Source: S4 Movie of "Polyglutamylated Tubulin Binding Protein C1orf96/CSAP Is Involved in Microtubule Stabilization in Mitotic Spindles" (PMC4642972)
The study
The authors raise or lower the level of CSAP, a protein found at centrioles, cilia and spindles that binds polyglutamylated microtubules, in cultured human cells, and examine the effect on mitotic spindles.

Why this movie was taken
It is one of three recordings (S2 to S4) of CSAP-overexpressing cells; S1 is the control. U2OS cells stably expressing GFP–α-tubulin (microtubules, green) and H2B-mRFP (chromatin, red to orange) were transfected with a CSAP overexpression plasmid; the text names TrAP-CSAP, whose small tag is not fluorescent, so CSAP itself is not seen. Colour assignment is inferred from the fluorescent proteins. Single panel, both colours merged. Imaging began 12 h after transfection, at 37 °C, one frame every 5 min. The printed clock counts from the start of recording: this clip runs from 6 h 10 min (round 75 of 289) to 13 h 15 min (round 160), 86 frames. Scale bar 10 µm.

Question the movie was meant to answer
How do microtubules and chromosomes behave over time in a CSAP-overexpressing cell around and during mitosis?

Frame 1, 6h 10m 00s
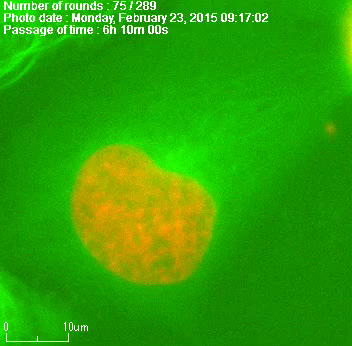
This U2OS cell is in interphase, about 18 h after transfection. H2B-mRFP shows decondensed, mottled chromatin filling a smooth-edged nucleus about 23 µm across, and the H2B-poor patches within it are probably nucleoli. No separate chromosomes or spindle are visible. GFP–α-tubulin is brightest in a notch on one side of the nucleus and fades outward with faint fibres, so the microtubule-organising centre probably sits in that notch. The haze elsewhere combines free tubulin with out-of-focus microtubules, and single centrosomes cannot be resolved.

Normally, the duplicated centrosomes separate as chromosomes condense. After the nuclear envelope breaks down, they organise a bipolar spindle whose microtubules capture kinetochores and align the chromosomes. The spindle checkpoint holds back anaphase until kinetochores are attached, usually for well under an hour or so in such cells.

CSAP binds polyglutamylated microtubules, which are enriched in centrioles and spindles, so excess CSAP could alter microtubule stability, pole integrity or the balance of spindle forces. The experiment asks whether this cell can still build two poles, align its chromosomes and divide on time. CSAP carries no fluorescence, so its level in this cell is unknown. Nothing here yet marks the cell as abnormal; the indented nucleus is compatible with ordinary interphase.

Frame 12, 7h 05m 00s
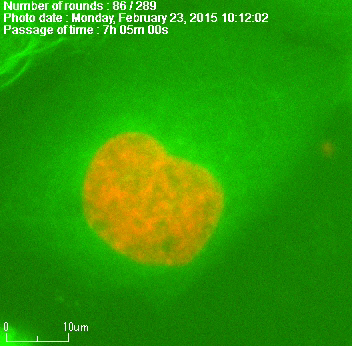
The cell is still in interphase or, at most, approaching mitosis: the nucleus keeps a sharp, unbroken edge, and no separate chromosomes or spindle have appeared. The H2B-mRFP mottling keeps essentially the same contrast over these 55 minutes, so chromatin compaction is not yet detectable. The nucleus is about 8% smaller in outline, which could be a slight change of shape as readily as early condensation.

The microtubule array has changed more clearly. GFP–α-tubulin was concentrated in the nuclear notch, but that focus weakens gradually, the faint fibres fade, and the signal spreads more evenly around the nucleus while the whole perinuclear region becomes somewhat brighter than its surroundings. The interphase network may be loosening before mitosis, or the centrosome may have moved out of the focal plane. Two separating asters would favour the first reading, and none can be resolved. The cell has not visibly rounded up, and nothing so far can be attributed to excess CSAP.

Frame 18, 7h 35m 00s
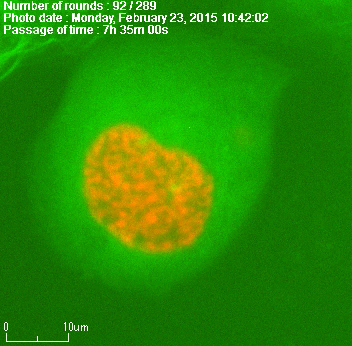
The cell is now in prophase: condensin and CDK1 activity are probably compacting the chromatin, which H2B-mRFP shows resolving from coarse mottling into short, separate threads. This first becomes detectable around 7h15m-7h20m, builds steadily and sharpens by 7h35m.

Two GFP–α-tubulin foci become recognisable over the nucleus from about 7h25m and are clearest at 7h35m, roughly 9 µm apart, one beside the notch and one over the opposite lobe. They are probably the duplicated centrosomes, separated along the nuclear surface and nucleating more microtubules. That favours premitotic reorganisation as the reason the notch focus weakened.

Rounding is abrupt: the cell margins pull in mainly between 7h30m and 7h35m, and the cytoplasm brightens relative to its surroundings as the cell thickens. The nucleus also shrinks slightly, but chromatin keeps its outline and tubulin stays largely excluded, so the envelope is probably still intact. With two foci, mitotic entry looks ordinary despite the CSAP plasmid.

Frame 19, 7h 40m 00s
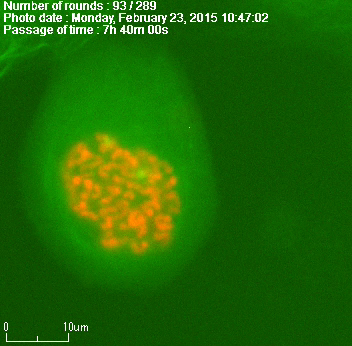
The nuclear envelope has broken down between 7h35m and 7h40m, and the cell is entering prometaphase. GFP–α-tubulin, largely excluded from the nucleus five minutes ago, now fills the space between the chromosomes as strongly as the cytoplasm, so free tubulin is no longer kept out. H2B-mRFP meanwhile resolves into short, thick, well-separated chromosomes, probably through continued condensin-driven compaction, and the smooth nuclear edge becomes lumpy as individual chromosomes project from it. The chromosomes still occupy the old nuclear territory and have not yet been drawn together.

The two probable centrosomes stand out more strongly, consistent with rising microtubule nucleation as they mature. They lie about 7.5 µm apart instead of 9 µm, which could be a real approach or a tilt in depth as the cell rounds. No spindle fibres are resolved between them.

Rounding continues, with one margin retracting by roughly 9 µm. The whole image dims because the display is scaled to the brightening chromosomes, so this is not a loss of tubulin; relative to its surroundings the cytoplasm keeps brightening as the cell thickens. Nothing here looks clearly abnormal.

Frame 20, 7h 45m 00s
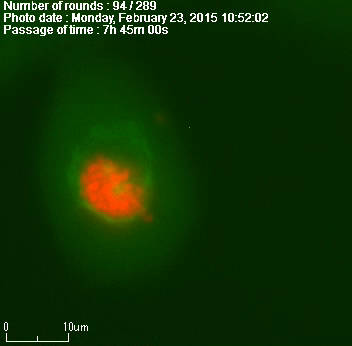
The cell is in prometaphase and is pulling its chromosomes and its leftover microtubules inward together. Within five minutes the chromosomes gather from a nucleus-wide array about 19 µm across into a dense mass roughly 10 µm across. In U2OS cells a contractile actomyosin shell on the nuclear envelope remnants pushes chromosomes inward just after breakdown (PMC13258745), so this is probably at work here, perhaps with dynein.

GFP–α-tubulin now forms an almost closed shell, roughly 12 by 16 µm in section, around the chromosomes and a chromosome-free region beside them. It probably consists of microtubules not attached to the centrosomes, swept in from the cytoplasm or held on membrane remnants of the nucleus. Two foci persist inside, only about 4 µm apart, and are probably still the two centrosomes. The poles may be approaching each other, or the spindle axis may be tilting in depth; no bipolar spindle is resolved.

One chromosome protrudes from the mass. The faint H2B speck about 10 µm away was already present well outside the nucleus in interphase and came in with the retracting margin, so it is probably a surface-bound fragment or a micronucleus rather than a chromosome lost now. Close poles this early do not establish a CSAP effect, and a peripheral shell alone does not either.

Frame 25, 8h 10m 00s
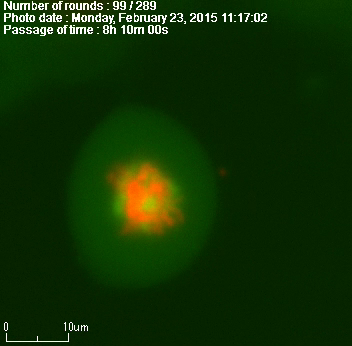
The cell is still in prometaphase about 30-35 minutes after envelope breakdown, and it is assembling spindle microtubules without aligning its chromosomes. The H2B mass loosens from a compact body into a ragged cluster about 12 µm across with projecting chromosome arms, possibly because polar ejection forces push arms outward while kinetochores are held inside.

The tubulin shell contracts onto the chromosomes within about ten minutes and breaks up into patches, probably through dynein-driven gathering of microtubules. One patch condenses into a focus at the edge of the mass by 7h55m, while both foci inside the mass are still visible. This edge focus is therefore probably a third centre made from shell microtubules, not a displaced centrosome. It then shifts along the mass and weakens. Meanwhile one inner focus enlarges and strengthens, the other fades, and another patch becomes distinct on the opposite flank by 8h05m. This is the first sign of irregular pole organisation. One focal plane cannot show which patches act as poles, and neither mitotic delay nor a CSAP effect is established.

Rounding sharpens the cell margin, and the H2B speck now lies just outside it, consistent with a fragment stuck to the cell surface.

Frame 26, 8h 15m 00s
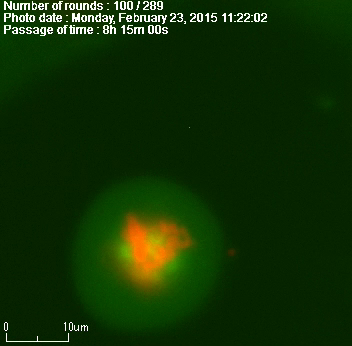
The cell is still in prometaphase, 35-40 minutes after envelope breakdown, and its chromosomes are now being organised around what look like three microtubule centres. Within five minutes the ragged H2B cluster becomes a rough Y or V: two arms diverge from a shared base, which blurs out of focus. GFP–α-tubulin foci lie in the bays between them, one on each flank and one in the cleft between the arms, about 5-8 µm apart. This arrangement favours a multipolar, probably tripolar, spindle, with kinetochores pulled between pairs of poles. A tilted bipolar spindle with stray microtubule clusters remains possible. The extra centre probably includes microtubules left from the collapsed shell, though fragmented or surplus centrosomes could also supply one, and one cell cannot tie it to CSAP.

The cell also rounds from an oval about 30 µm long to a near-circle about 25 µm across and shifts roughly 9 µm, while its neighbour hardly moves, probably as adhesions release. The separate H2B speck travels with it, as expected for a fragment attached to its surface.

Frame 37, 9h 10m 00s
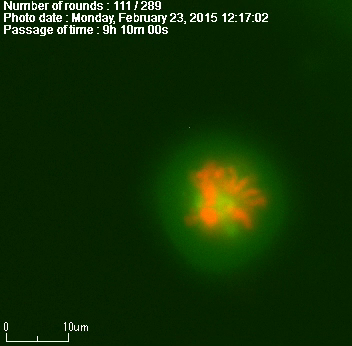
The cell is still held in prometaphase, about 90-95 minutes after envelope breakdown. That is longer than expected for an ordinary division, so a mitotic delay is now likely. The three GFP–α-tubulin centres persist, only about 4-5 µm between neighbours, which strengthens the multipolar reading, although a pole tilted in depth could still confuse the geometry.

The chromosomes settle into two unequal groups: a dense bar, like a partial metaphase plate, between the flank and central foci, and a looser fan around the central focus with arms pointing outward. The fan opens gradually from 8h25m, probably because kinetochores are held near that pole while polar ejection forces push the arms away. No sister chromatids separate, so unattached kinetochores are probably keeping the spindle checkpoint active.

The rounded cell moves about 15 µm, mostly between 8h40m and 9h00m, consistent with weak adhesion. The H2B fragment trails around its margin, then fades. Neither CSAP nor imaging stress can be assigned as the cause from this cell alone.

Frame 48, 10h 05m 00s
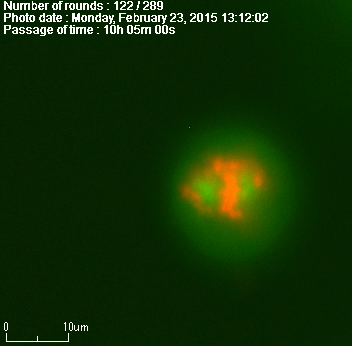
The cell is still arrested before anaphase, about 145-150 minutes after envelope breakdown, but its spindle has been reorganised toward two dominant poles. The earlier dense bar loses its distinct form by about 9h40m, while the chromosomes that fanned out from the central focus draw together into a new, straighter plate from 9h40m to 9h55m, about 10 µm long by 10h05m.

The neighbouring flank and central GFP–α-tubulin foci approach from about 4.4 to 3 µm and merge by 9h50m into one stronger focus on one side of this plate. Such pole coalescence turns multipolar prometaphase spindles bipolar in other cancer cells, at the risk of wrongly attached kinetochores (PMC2719800); dynein or the kinesin HSET may drive it here. Across the plate a second focus emerges, faint from about 9h30m and clear by 9h50m. It may be the third centre, repositioned or rotated into focus, so the stable tripolar spindle I favoured is less certain.

Alignment is incomplete: chromosomes curve behind the stronger pole and a few lie beyond the other, so unattached or wrongly attached kinetochores could be sustaining the checkpoint. The visible poles are only about 6.5 µm apart, suggesting a short or tilted spindle.

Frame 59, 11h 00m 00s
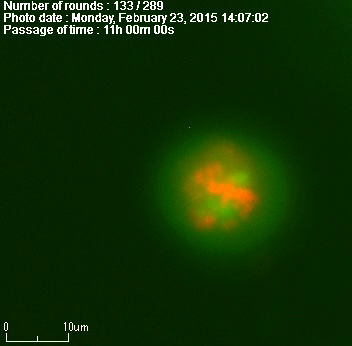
The cell is still arrested before anaphase, about 200-205 minutes after envelope breakdown, and its whole spindle is turning. The plate and the two poles swing together by roughly 55-65°, spread over most of the interval with no sustained faster phase. Cortical dynein pulling on astral microtubules could do this, but rolling of the weakly attached cell is equally possible.

The poles stay only about 6 µm apart, so the spindle has not elongated. By 10h25m-10h50m the chromosomes behind the stronger pole form a broken ring around it, probably mono-oriented chromosomes with arms pushed outward. Such chromosomes would keep the checkpoint active despite a well-formed plate.

The spindle becomes less orderly late in the interval: by 11h00m the plate, still about 10 µm long, is bent and irregular. The formerly stronger pole is two-lobed by 10h40m-10h45m and weaker by 11h00m. A blurred H2B haze beyond the plate, visible from about 10h50m, suggests chromosomes above or below the focal plane. Tilting could explain all three changes, but renewed pole splitting remains possible. No sister separation is visible.

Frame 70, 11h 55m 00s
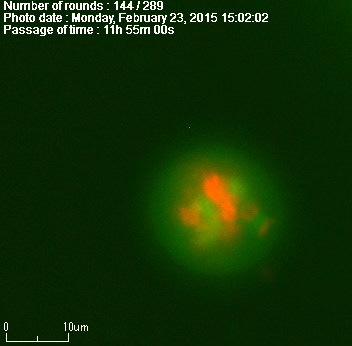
The cell is still arrested before anaphase, about 255-260 minutes after envelope breakdown. It has rebuilt its plate but now shows evidence of another microtubule centre. Chromosomes gather from the irregular cluster into a compact, straight bar about 8-8.5 µm long, mostly between 11h20m and 11h45m. Meanwhile the plate and the pole axis swing back by about 30°, reversing part of the earlier turn, mostly after 11h25m. A spindle that rocks to and fro fits shifting cortical pulls or a loosely held, rolling cell better than steady rotation. The H2B haze beyond the plate fades meanwhile, so tilting probably explains at least part of the disorder at 11h00m.

Near the cortex, off one end of the plate, small H2B clumps appear from about 11h35m-11h45m. By 11h55m a compact GFP–α-tubulin focus lies between two of them, about 7 µm from the plate centre. It is probably a minor pole holding a few chromosomes, which revives the multipolar reading. It may have rolled into focus rather than newly split off, and its centriole content is unknown.

The formerly stronger pole remains broad and poorly focused, with chromosomes still stranded behind it. Such uncongressed chromosomes probably keep the checkpoint active; no sister separation is visible.

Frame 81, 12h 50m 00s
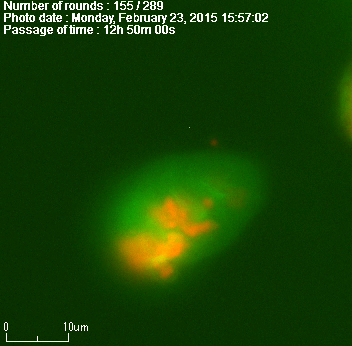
After about 4.5 hours in mitosis, the cell appears to leave its arrest through a disordered exit with chromatin in several groups, and no division is completed. The plate breaks up by 12h05m. Rounded, chromatin-free blebs appear by 12h10m, and by 12h15m the cell is deformed into several lobes, with H2B-mRFP in at least three unequal masses. Such blebbing and constriction suggest that CDK1 activity has fallen and cortical actomyosin is contracting, by checkpoint silencing or slippage; paired sister separation is not resolved. Blebbing of a dying cell could look similar at first.

At 12h20m a narrow neck joins a large lobe with almost no chromatin to the chromosome-bearing body. The neck reopens by 12h30m, and by 12h40m one oval cell remains, so the furrow, or furrow-like constriction, has regressed. At 12h20m-12h25m a straight microtubule bundle about 6 µm long runs from a compact GFP–α-tubulin focus in the lower chromosome mass toward the upper one. It may be remnant spindle microtubules and has shrunk to a diffuse patch by 12h30m, while the compact focus, probably a surviving pole, persists. Small clumps flanking tubulin nearer the lobe support the minor pole inferred at 11h55m.

The two main chromatin groups stay only about 6-7 µm apart and look clumped, with no clear nuclei yet. Restitution into a tetraploid, perhaps multinucleate, cell is possible, as is early death, and CSAP's role is unproven.

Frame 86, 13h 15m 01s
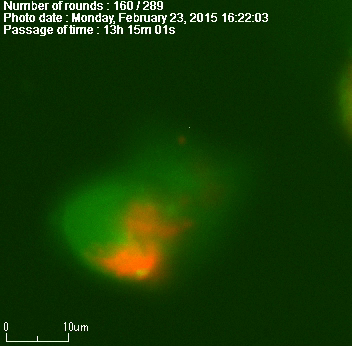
The cell remains rounded and undivided about 5.5 hours after envelope breakdown, and its chromatin is clumping without forming recognisable nuclei. The two main H2B-mRFP groups do not segregate further; if anything their spacing narrows from about 6-7 to 5.5 µm. The lower group loses its lobes and packs against the cortex. The chromosomes may be adhering to one another as CDK1 activity falls, as in telophase, but viewing angle could contribute. A compact GFP–α-tubulin focus persists on its cortical side, consistent with a surviving pole, and a diffuse tubulin patch remains between the two groups, while no organised spindle or midbody is visible.

The cell also tilts or deforms, mainly from 12h55m to 13h05m: a chromatin-free cytoplasmic lobe gains a sharp margin while the opposite end and upper chromatin group blur, so their dimming is probably focus. The outline again looks two-lobed, so restitution into a single cell is not assured. Without respreading, nuclear reformation or clear fragmentation, neither survival nor death is settled. The prolonged, disordered mitosis is clear; its link to CSAP needs the control comparison.

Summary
Mitosis normally relies on two centrosomal poles, whose microtubules attach and align the chromosomes before the spindle checkpoint permits anaphase. This U2OS cell entered mitosis in an apparently ordinary way: chromatin condensed from about 7h15m-7h20m, two probable centrosomes appeared by 7h35m, and the nuclear envelope broke down between 7h35m and 7h40m. At 7h45m an almost closed shell of microtubules surrounded the chromosomes and both foci. It contracted onto the chromosomes and broke into patches, and a third focus formed at the edge by 7h55m while both inner foci were still present. The cell then failed to establish a stable bipolar spindle. Three microtubule centres were visible from 8h15m to 9h10m, with chromosomes split between them. By 10h05m two dominant, closely spaced poles flanked a partial plate, after two foci merged, but some chromosomes stayed behind the poles. The spindle turned by about 60° until 11h00m, became irregular, then swung back by about 30° as a compact plate re-formed by 11h55m, when a probable minor pole appeared. Unattached or wrongly attached kinetochores probably sustained the checkpoint. The plate broke up by 12h05m, and the cell blebbed from 12h10m and was lobed by 12h15m. A constriction then reopened. At 13h15m the cell had clumped, unequal chromatin masses, no recognisable nuclei and no completed division.

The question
The movie answers the question partly. In this cell, microtubules formed extra or unstable foci, chromosomes aligned incompletely, and mitosis lasted over four hours before a disordered exit without visible division. The 7h40m frame shows near-normal entry with two foci, 7h45m the microtubule shell, 8h15m the three centres, 11h00m stranded chromosomes around an irregular plate, and 13h15m the failed outcome. The delay is clear: the control cell of S1 goes from mitotic entry to anaphase in about 25 minutes with two poles, no visible shell and a clean division. Both other CSAP recordings (S2, S3) also show peripheral tubulin gathering into several foci, a prolonged mitosis and an abnormal end, so the defect recurs. A multipolar spindle is likely but not certain here, because a single focal plane cannot exclude tilted poles. The movies are consistent with an effect of excess CSAP but cannot prove it: CSAP is invisible, these are a few chosen cells, the control was filmed on another day, and counts with transfection and imaging controls are needed.

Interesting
1. A third focus formed as the microtubule shell collapsed. Microtubules not attached to centrosomes may therefore have seeded an extra pole, perhaps stabilised by excess CSAP, instead of being absorbed by the two centrosomes. I am fairly confident of the shell and its collapse, moderately of the extra pole, and unsure of CSAP's role; the five-minute interval could have missed a brief shell in the control. Centrin and pericentrin markers with fast three-dimensional imaging would show whether the extra pole lacks centrioles, and dynein inhibition whether gathering makes it.

2. The two dominant tubulin foci stayed only about 5.5-6.5 µm apart from 10h05m to 11h00m, against about 7.5 µm between the two half-spindle centres in the control metaphase. Outward forces may be weak, or the spindle may be tilted; the difference is modest and confidence is low. Three-dimensional pole distances in many cells, and after altering tubulin polyglutamylation or Eg5 activity, would test this.

3. At 12h20m, constriction produced a lobe almost free of chromatin, then regressed. Cortical contraction may have been uncoupled from chromosome position, after checkpoint slippage or belated satisfaction. I am fairly sure of the constriction, not of its cause or a true furrow. Cyclin B, Mad2 and RhoA or anillin reporters would test this, with longer tracking to settle the cell's fate.

